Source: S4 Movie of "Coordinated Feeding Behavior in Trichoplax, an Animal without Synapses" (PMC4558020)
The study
The authors film live Trichoplax adhaerens (Grell strain), a small flat marine placozoan, on cover glass with microalgae, from whole animal to subcellular scale, to learn how its cells behave during feeding.

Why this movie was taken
It looks closely at the ventral surface of an animal that has stopped over clumps of algae. Small red particles are the large ventral granules of lipophil cells, stained with Lipidtox. Green is FM1-43, added to the seawater; it stains plasma membrane dimly and any granule content outside the cells more brightly. Large orange ellipses are algae (autofluorescent; probably Rhodomonas salina); bright green patches are debris. Single panel, single focal plane, red and green channels captured simultaneously on a resonant scanning confocal (about 150-300 ms per frame for this method; playback sampling not stated). Field of view 230 x 230 µm. A clock is at upper right, but its digits are hard to read and it seems not to match the clock times in the caption.

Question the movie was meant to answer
What, if anything, happens to the lipophil granules, the algae and the ventral surface over time, and where?

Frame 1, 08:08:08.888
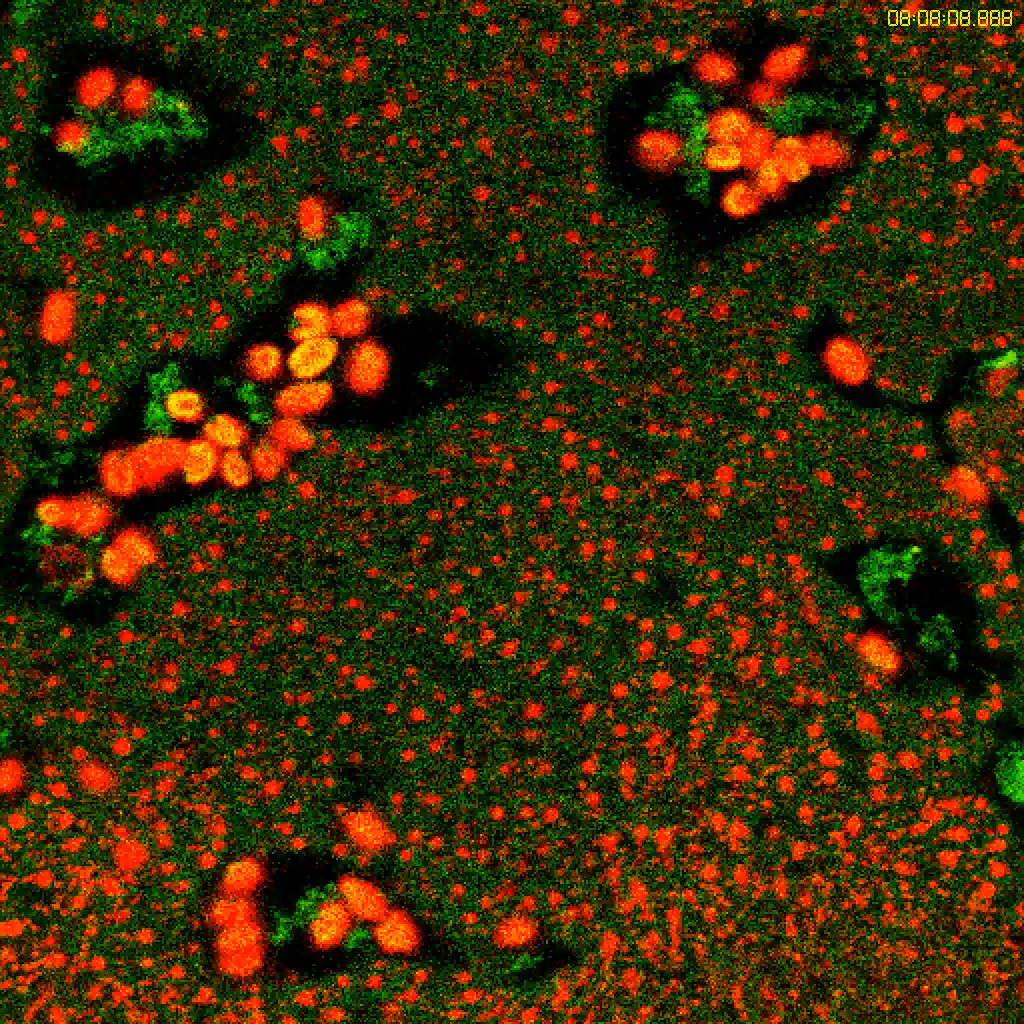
Trichoplax feeds without a mouth or gut: its ventral epithelium settles over algae and digests them outside the body, and the cells then absorb the products. This epithelium consists mostly of thin ciliated cells, which also carry the animal across the substrate, with lipophil and gland cells scattered among them. Each lipophil cell holds a large granule close to the ventral surface, and Lipidtox marks these granules as small, well-separated spots across the epithelium. Their position suggests a cargo ready for release. If so, a granule should vanish abruptly while FM1-43 brightens at the same spot as its contents meet seawater, and the movie can show whether this occurs everywhere or only beside algae.

For now the animal looks poised over its food. Most algae are plump ovals with strong pigment autofluorescence, so they are probably intact. One at the end of the long clump is dim and ring-like, either already damaged or out of focus. The epithelium arches over the clumps, leaving dark pockets that lack granules and membrane signal in this plane, probably seawater-filled. Granules look denser and more streaked toward one edge, which could reflect tissue depth or motion. I see no clear sign of secretion yet, though one frame cannot exclude it.

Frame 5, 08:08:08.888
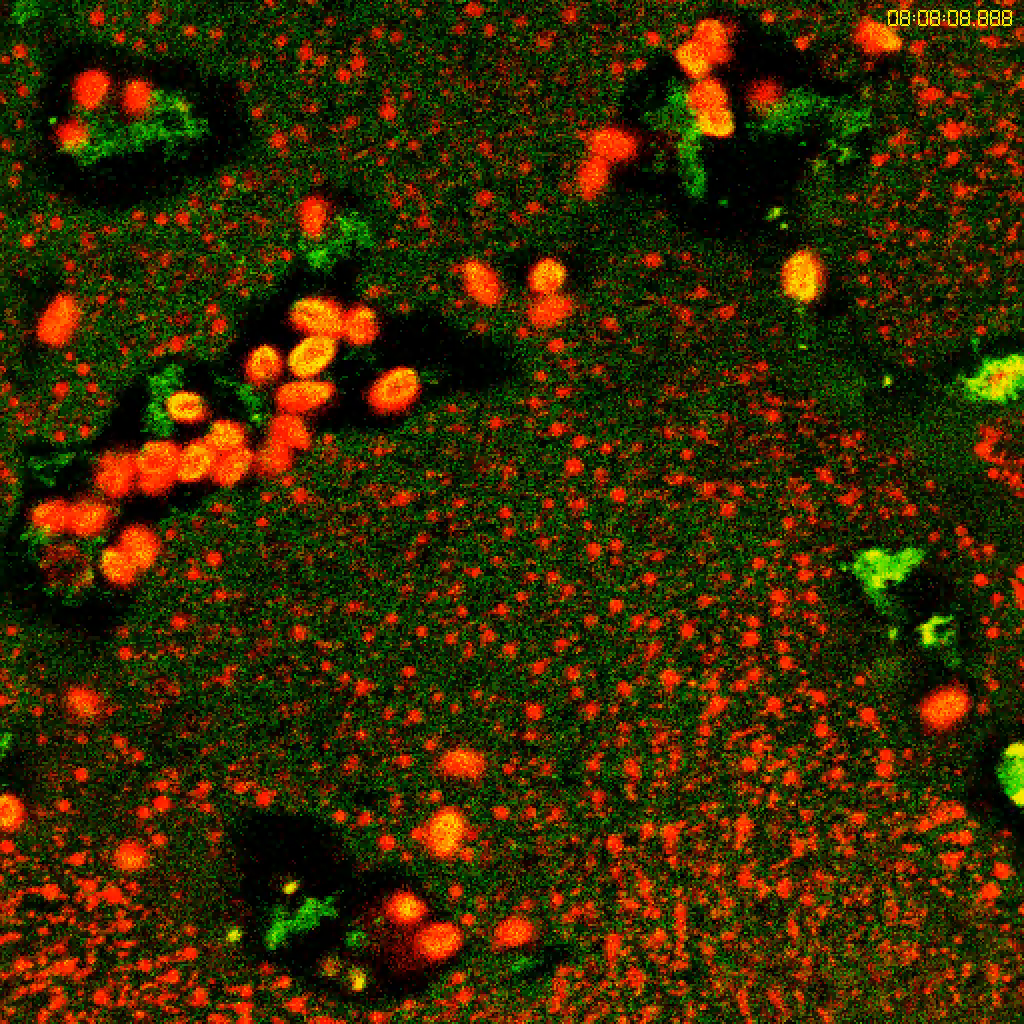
The animal has begun to secrete onto its food, patch by patch. Its ventral surface stayed quiet at first. Then debris in the right pockets took up FM1-43, its signal rising by roughly half, and debris in the lower pocket has now started to brighten. Debris at the upper left and at the end of the long clump did not change, so a focus shift or a general rise in dye is a poor explanation.

Small FM1-43-bright specks have also appeared beside the upper right and lower pockets, some still carrying Lipidtox-channel signal. This is how granule contents should look once outside the cell; in other animals of this species they stain with FM1-43 as lipophils release them beside algae (PMC11452194). I cannot trace a speck to a particular vanished granule, so release is the likely reading rather than a directly seen event.

Algae in the right, lower and upper right clumps loosened and scattered as this happened, while the long clump mostly held its place. Cilia or a sudden movement of the epithelium could have pushed them. Most algae are still plump and not filled with FM1-43. A faint haze in the pigment channel beside the lower clump may be leaking pigment or a cell out of focus. Granules persist across most of the epithelium, so any secretion is local.

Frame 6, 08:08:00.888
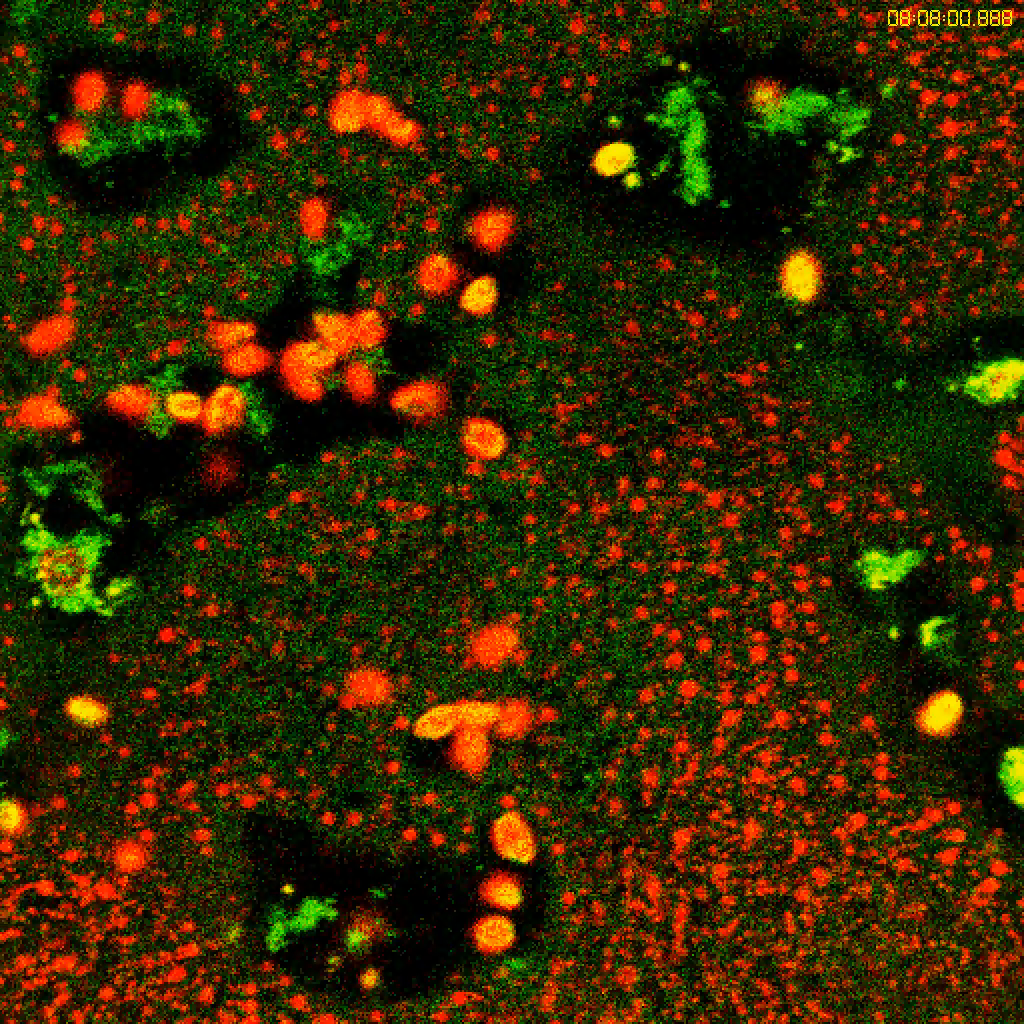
The first algae are now probably lysing as secretion spreads to new patches. Three isolated algae, two at the upper right and one by the right pocket, have become evenly filled with FM1-43, whereas algae still in clumps keep only a dim outline in the same plane. Dye filling of the cell body is what a permeabilised alga should show. In other animals of this species, lysis often follows granule release within 2 s, and lysed algae stain strongly with FM1-43 (PMC11452194).

FM1-43 on debris rose by almost half in the upper right pocket and nearly doubled at the lower end of the long clump, where bright material and specks now surround the dim, ring-like alga. Debris at the upper left stayed unchanged, so the response is reaching the patches one after another. New specks also dot the upper right pocket; they are probably released granule contents, although none can be matched to a lost granule.

The upper right clump has emptied of almost all its algae, and the long clump has broken up and left a dark hole in the debris where algae had sat. Cilia or the moving epithelium probably drove this, because the upper left algae and nearby epithelium have barely shifted. Lipophil granules persist widely, so secretion looks local.

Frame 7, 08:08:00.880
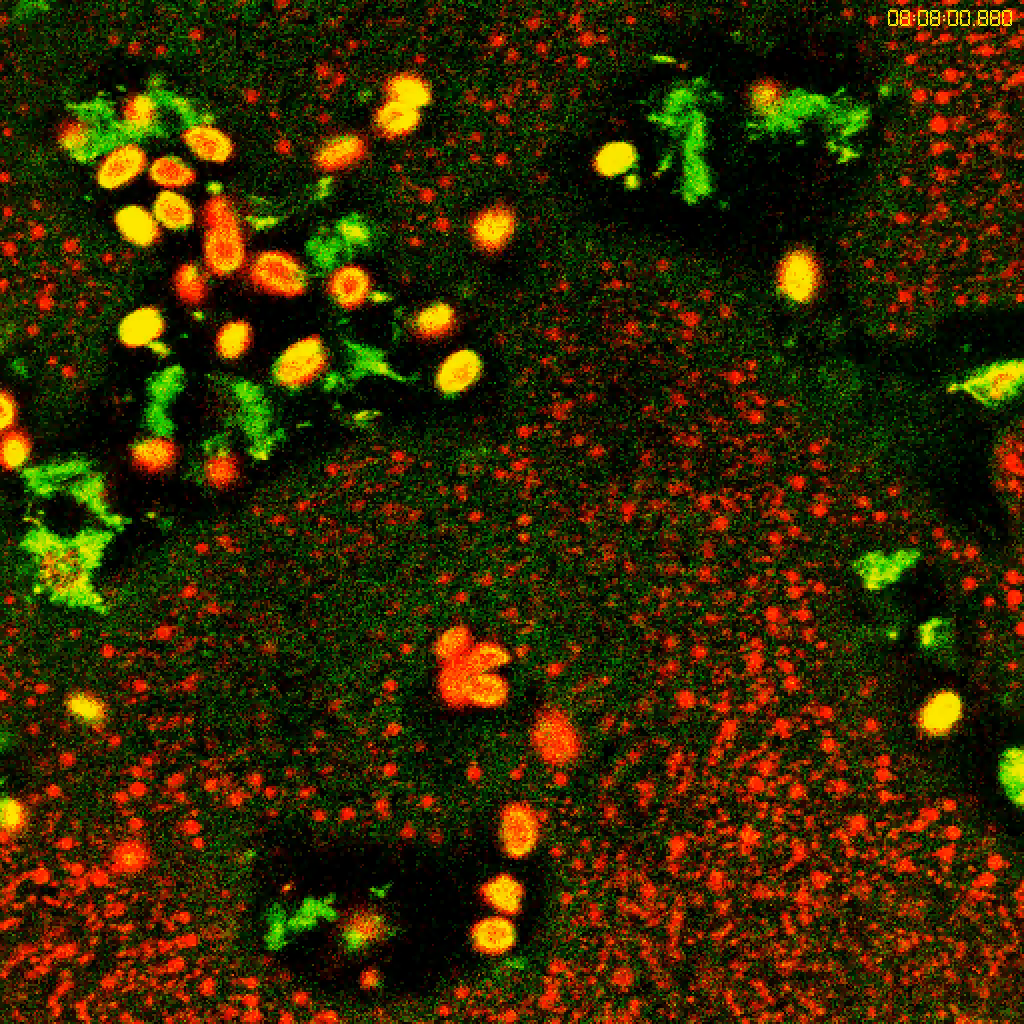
Secretion and lysis have probably reached the upper left food patch, where the animal has also lifted its ventral epithelium. Debris there brightened with FM1-43 by about half after staying flat until now. Around it, many algae have gained FM1-43, some as a bright shell around a dimmer centre and some throughout, so dye seems to be entering from the cell surface as membranes become leaky. Strongly stained algae rose from about six to about eighteen across the field. A central group of algae, equally sharp, stayed dim, which argues against focus as the cause.

The strip of epithelium between the upper left algae and the former long clump has left this plane with its granules, joining two seawater pockets into one. In other animals of this species, the epithelium around a releasing lipophil moves away from the glass (PMC11452194). Withdrawal therefore explains the loss of many granules at once; fine specks and threads stained with FM1-43 among the algae could be the contents of the fewer granules actually released, though I cannot match them.

The algae now lie spread out, probably pushed by cilia or by the lifting tissue. Movement is again local: central algae regrouped, while those by the right pockets and much of the granule pattern at lower right barely moved.

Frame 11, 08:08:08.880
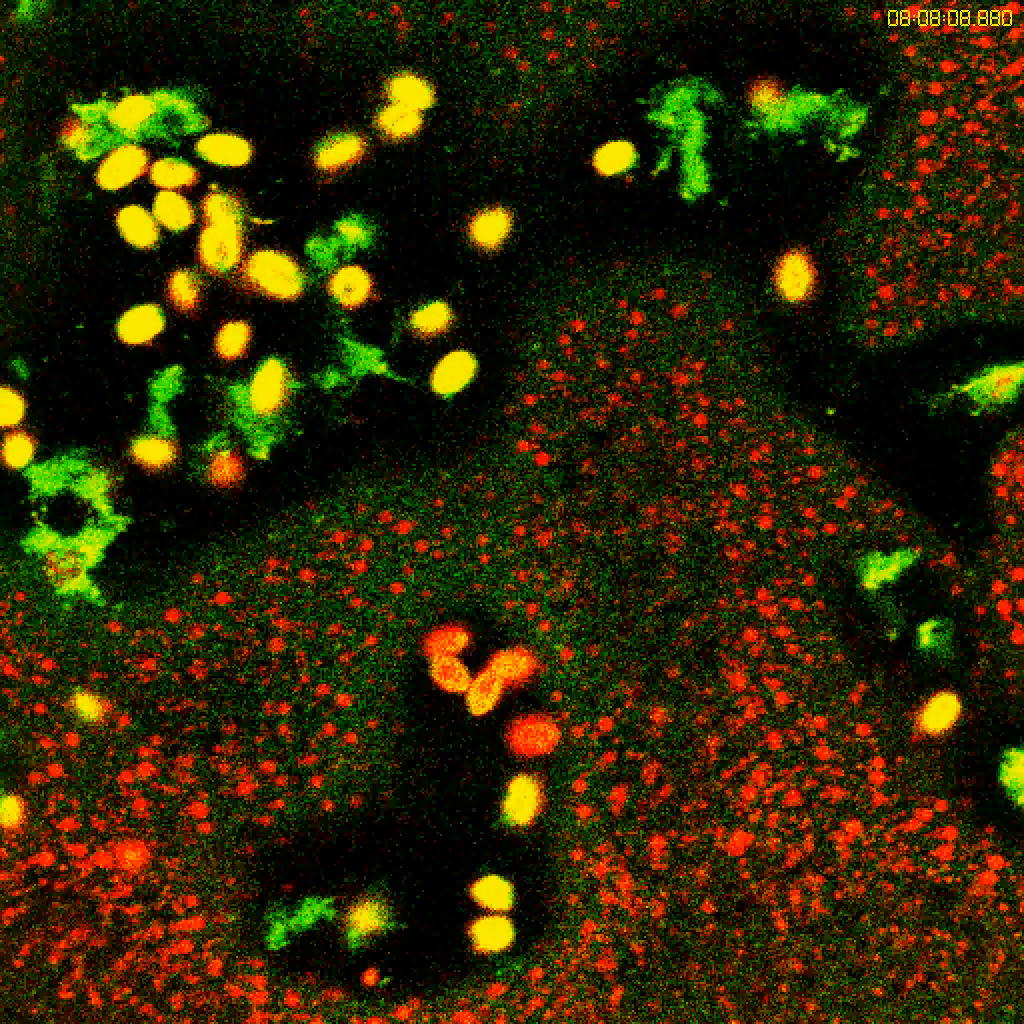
Lysis is spreading through the upper left patch while the animal lifts its ventral epithelium farther off the glass. Algae that began with an FM1-43 rim filled in over a few frames and then levelled off, and strongly stained algae increased from about eighteen to thirty. Their outlines did not grow or blur, and debris beside them stayed in place. Membrane permeabilisation with dye entry is therefore much likelier than refocusing. The central group of four algae provides a comparison in the same plane: it opened from a compact cluster into a V but took up little dye, so these cells probably escaped the lytic secretion. Lysed algae keep their shape, so outline alone does not show that an alga is intact.

The tissue between the upper left and upper right pockets faded progressively until the two joined, while the lower pocket spread up to the central algae. Lipophil granules left this plane with the membrane signal, and no matching FM1-43 puffs appeared, so withdrawal explains their loss better than secretion. Such lifting forms a space that holds food and secretion, described in this species as a feeding pocket (PMC11452194). What pulls the epithelium up is not reported here.

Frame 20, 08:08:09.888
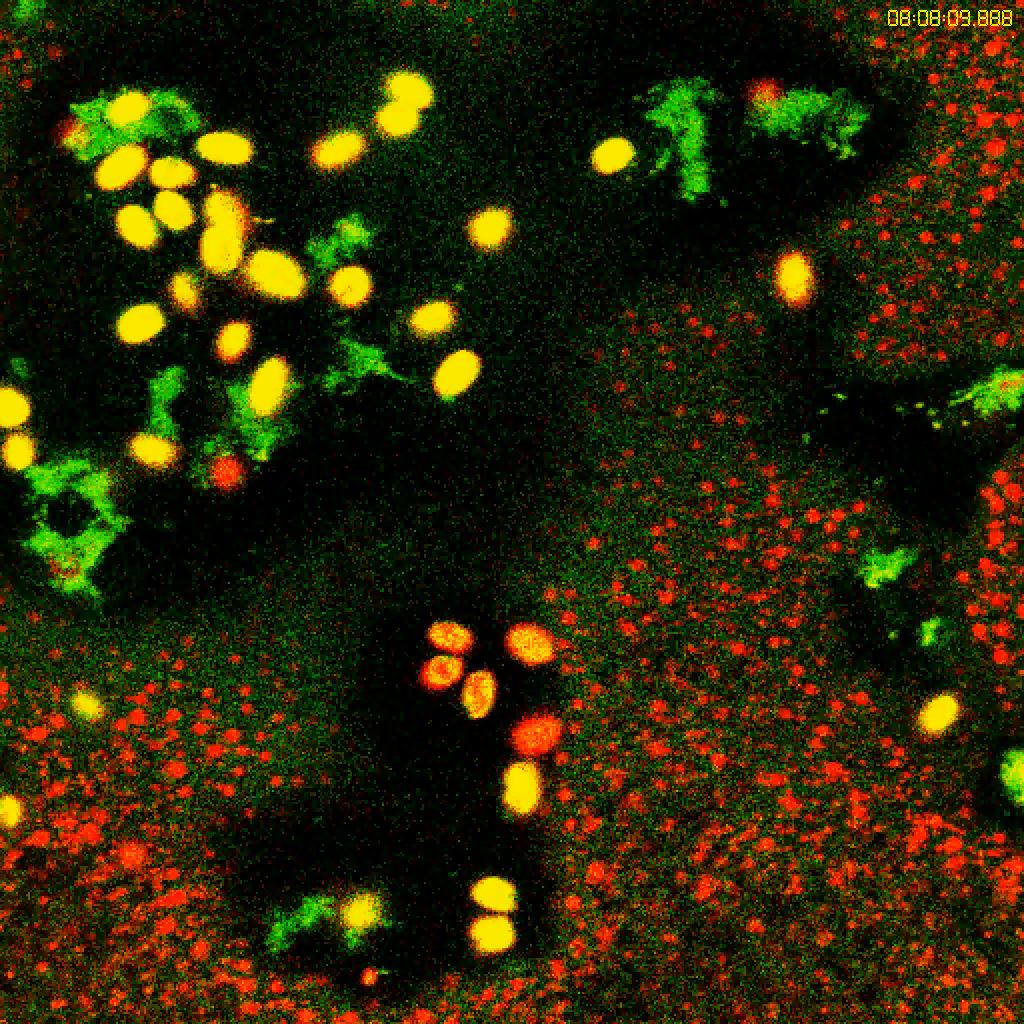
The animal is still lifting its ventral epithelium off the food, and the upper left and lower seawater spaces have now nearly merged around the central algae. The intervening tissue faded gradually with its lipophil granules, again without matching FM1-43 flashes. Algae and debris in the upper left stayed sharp and granules farther away stayed in focus, so this is local withdrawal rather than focal drift. Epithelium bordering the right pockets also changed outline while nearby algae held still, so the tissue is probably sliding or deforming over stationary food.

The V of central algae separated into individual cells early in the interval, then barely moved. A brief ciliary push, followed by loss of contact as the epithelium rose, could explain this. These four cells remain weakly stained by FM1-43, while the alga just below them and the pair beyond it stay strongly filled. Lysis therefore seems to have stopped after its burst, sparing cells only a few micrometres from its victims.

Several small FM1-43-bright specks, some with Lipidtox-channel signal, appeared in the right pocket beside debris. Further granule contents are possible, but fragments shed from that debris fit equally well.

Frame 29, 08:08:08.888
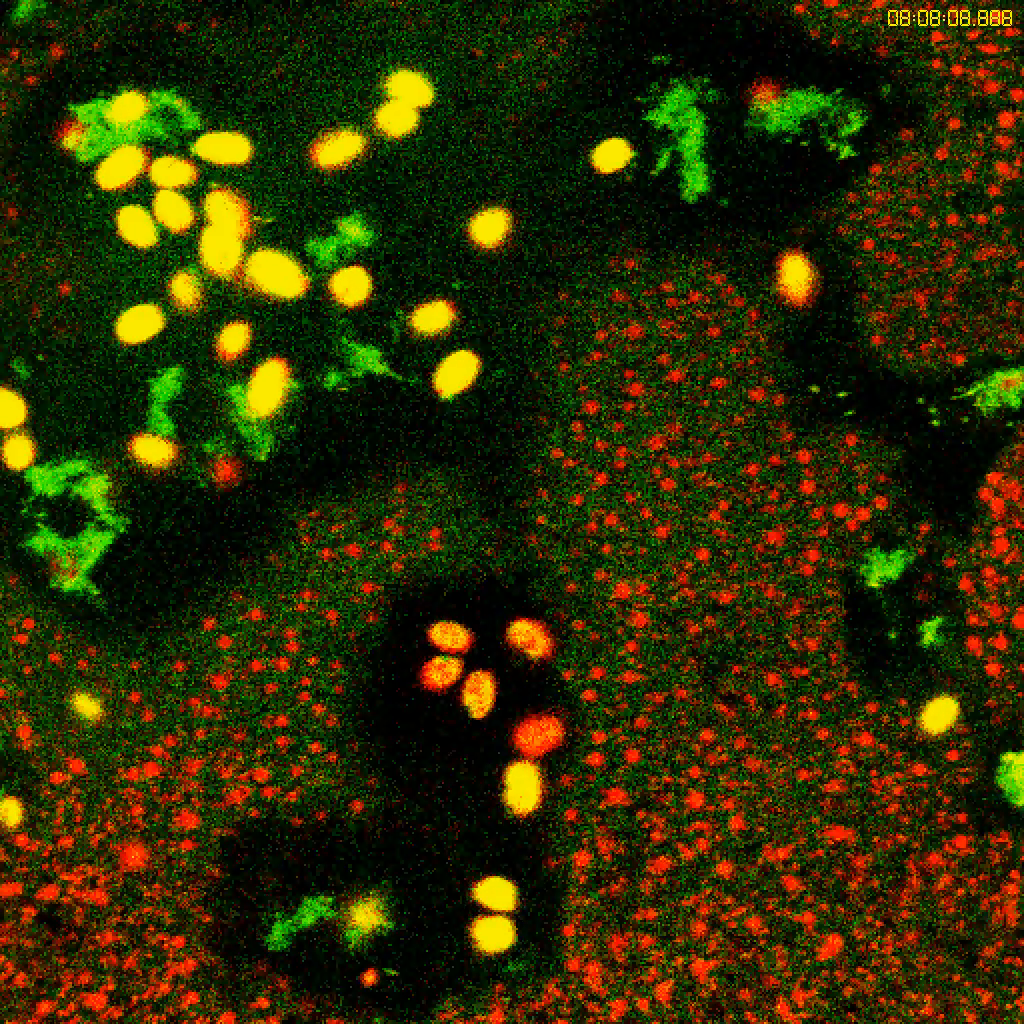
The animal is now lowering its ventral epithelium back toward the glass, so the earlier lifting was a reversible movement rather than a steady retreat. Lipophil granules and dim membrane signal gradually reappeared across the upper central epithelium and in the strip between the upper left and lower spaces, separating these pockets again. Their return strongly supports withdrawal, not secretion, as the reason so many granules vanished there, although I cannot match individual granules.

The algae and debris barely moved and mostly stayed sharp, which argues against a large focal shift. Bringing the epithelium closer and partly enclosing the lysed algae would help confine what they release and bring it near the cells that absorb it; that benefit is a guess here. A faint FM1-43 haze has also begun to grow around the upper left algae, which could be overlying membrane nearing focus or material dispersing in the pocket.

The lysed algae remain strongly filled with FM1-43 and the central group remains weakly stained, so no new lysis is evident. The specks in the right pocket shifted a little without a new burst.

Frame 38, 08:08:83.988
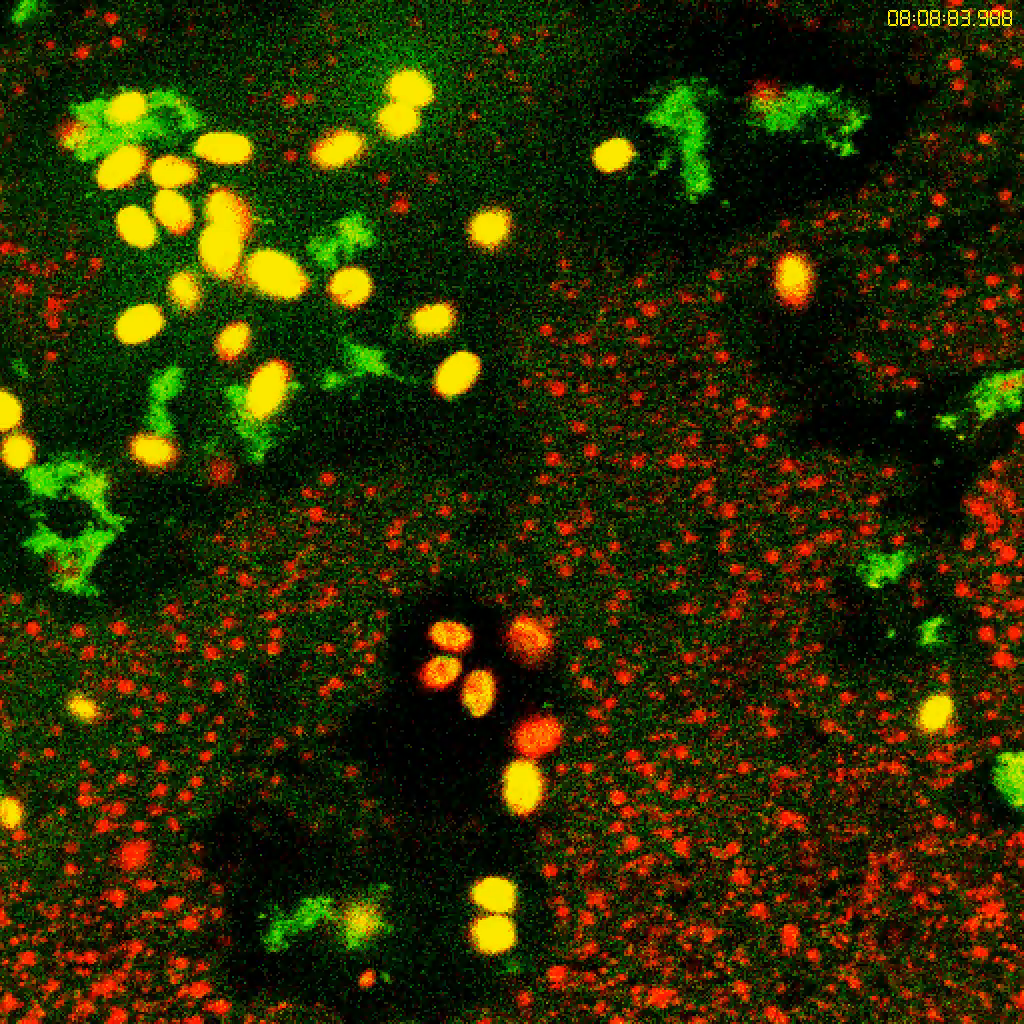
The animal keeps lowering its ventral epithelium over the upper left food patch, but the movement is uneven, more like a ripple than a uniform flattening. Lipophil granules have appeared at the patch's left side and among its upper algae, and the strip below the patch has filled with them. Meanwhile, the epithelium to the left of the central algae dimmed and lost granules as the lower pocket spread toward it, so that part is probably lifting. The algae barely moved, which points to tissue motion rather than drift of food or focus. Trichoplax is known to churn its central tissue after it has lysed algae (PMC11452194), and this could be the start of that behaviour.

A diffuse FM1-43 glow has built up gradually around the uppermost pair of lysed algae. Descending membrane or dispersed granule and algal contents could cause it; I see no discrete flash or lost granule to support new release. One of the central algae, still unfilled by dye, has blurred and lost green-channel signal, which a slight tilt or shift out of focus explains well. Lysed algae elsewhere stay filled and keep their shape.

